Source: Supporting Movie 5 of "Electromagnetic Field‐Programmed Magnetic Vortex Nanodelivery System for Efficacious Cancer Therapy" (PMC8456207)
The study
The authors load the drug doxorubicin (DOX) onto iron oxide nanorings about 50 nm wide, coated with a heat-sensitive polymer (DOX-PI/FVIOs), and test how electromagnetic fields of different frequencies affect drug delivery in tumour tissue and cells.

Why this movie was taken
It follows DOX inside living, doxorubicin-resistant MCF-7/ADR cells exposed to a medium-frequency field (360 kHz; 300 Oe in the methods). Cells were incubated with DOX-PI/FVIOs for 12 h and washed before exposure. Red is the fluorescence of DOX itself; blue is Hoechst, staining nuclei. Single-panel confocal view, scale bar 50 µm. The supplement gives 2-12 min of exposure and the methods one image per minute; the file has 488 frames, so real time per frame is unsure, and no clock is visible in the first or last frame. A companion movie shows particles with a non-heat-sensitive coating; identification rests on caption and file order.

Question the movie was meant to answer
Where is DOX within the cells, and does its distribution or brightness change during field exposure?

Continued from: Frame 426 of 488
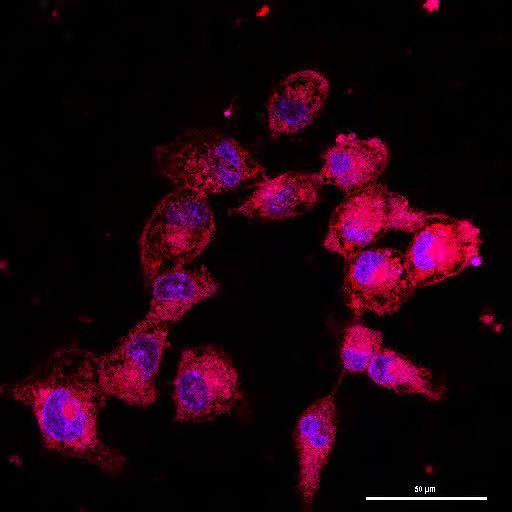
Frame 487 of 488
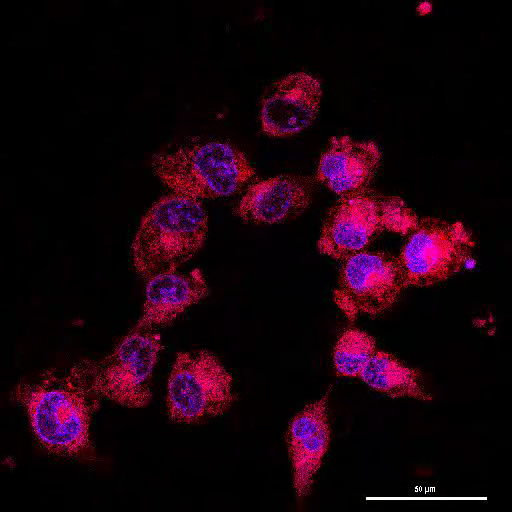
The cells end the recording with DOX in both cytoplasm and nuclei, and the section's passage through mid-nucleus gives a fairly clean test of delivery. Soon after the previous frame, skirts retract from view and the patchy upper-left nuclei become broad, rimmed profiles. Their interiors are the darkest, but DOX follows their rims and Hoechst-bright spots, and cluster, pair and spindle nuclei stay brighter in DOX than the cytoplasm around them. Cytoplasm above or below the nucleus should contribute least here, so some of the drug is probably on chromatin. The uppermost nucleus excludes DOX most, except at one Hoechst-bright spot, perhaps dense chromatin or a cytoplasmic fold.

DOX then fades slowly in nuclei and cytoplasm as tails shorten and the lower cluster nucleus covers its pool. Late in the interval DOX, tails and that pool return together, so a climb and partial descent fit better than efflux and renewed release, with little net loss between matching levels.

Raised lobes stay DOX-rich throughout. The left-chain knob reappears above the base, so I dismissed a bleb there too readily. The nuclear drug persists, but the field's role cannot be read from these cells alone.

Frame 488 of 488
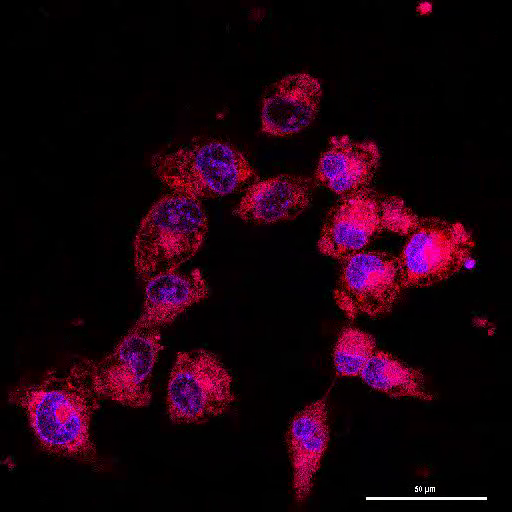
The cells end the movie with DOX in their nuclei as well as in bright pools beside them, and this last small change again fits a slightly lower optical section rather than drug movement. The process from the lowest spindle cell now visibly reaches the pair above it, while the large lower-left nucleus closes further around a more distinct DOX pool.

The rightmost nucleus becomes a narrower crescent beside a broader pool, so part of the overlap there was cytoplasm in a nuclear fold, although the nucleus itself keeps DOX signal. The uppermost nucleus's spot with both signals shrinks and dims slightly, as a chromatin spot or small fold leaving the plane would, and the rest of that nucleus stays the darkest of all.

Blebs persist without spreading. In most cells nuclear DOX is now at least as bright as the surrounding cytoplasm, compared with well under half at the start. Changed depth and detection prevent judging the absolute amount, and drug quenched on DNA or on carriers could go unseen.

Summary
These resistant cells take up DOX on nanocarriers, probably by endocytosis, which bypasses membrane pumps on entry. To act on DNA, the drug must leave carrier and endosome and reach chromatin. At frame 1, DOX fills the cytoplasm as haze and puncta, with pools beside or within folds of DOX-poor nuclei, and one cluster is already blebbing.

Up to frame 163 DOX rises and falls as the optical section moves, on top of a slow loss of about half shared by nucleus and cytoplasm, probably bleaching. Nuclei stay at about 0.4-0.5 of the cytoplasm. At frame 164 nuclear DOX rises about threefold while cytoplasm rises 1.5-fold, and at frame 306 it rises threefold again while cytoplasm doubles. After each step nuclei keep the drug, following Hoechst rims and spots. By frame 488 nuclear DOX equals or exceeds the surrounding cytoplasm in most cells, which remain attached, with blebs persisting. Real time per frame is unknown.

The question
The movie answers it largely. DOX starts cytoplasmic and perinuclear, and ends in the nuclei as well, while the perinuclear pools remain. The change is sharp, as the authors' caption says. Depth does not explain it, since it holds at matching Hoechst sections, and neither does gain, since nuclei brighten more than equally bright cytoplasm. One-frame Hoechst steps at frames 257, 285 and 350 leave nuclear DOX unchanged, so simple mixing of the displayed channels is unlikely. In the companion movie of particles with the non-heat-sensitive coating, nuclei stay at about 0.4 of the surrounding signal throughout, though in a denser culture. That supports a carrier-dependent effect.

Limits remain. Both jumps coincide with field shifts, grainier DOX and weaker Hoechst, so new acquisitions probably began there and entry itself was not filmed. Optical spectral overlap or a thicker section could contribute. Field onset is unmarked, and no unexposed cells with the same carrier are shown, so delivery is well supported but the field's part is inferred.

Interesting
Delivery is uneven: cluster, pair and spindle nuclei fill most, and upper-left nuclei least, the uppermost nearly excluding DOX except at one spot. Carrier load or endosome fragility may differ between cells, since the blebbing cluster also holds the brightest stores. Confidence is moderate. Galectin-3 puncta, a lysosome marker and z-stacks at fixed settings, with and without field, would test it.

Several nuclei wrap around DOX pools, notably the large lower-left and rightmost ones. Perinuclear vesicles or Golgi probably occupy these folds, so flat images can mistake pocketed drug for nuclear drug; the filling of the nucleus outside the pools cannot be explained that way. I am fairly sure of the folds, less of their contents. Lamin, Golgi and lysosome labels in 3D would tell.

A few cluster vesicles carry both DOX and Hoechst signal (frame 103). Acidic compartments may trap both weak bases: as MCF-7 cells became DOX-resistant in other work, drug and lysosomes gathered beside the nucleus (PMC5043608). Engulfed DNA fragments or spectral overlap are alternatives. Confidence is low. LysoTracker, bafilomycin and single-dye controls would separate these.

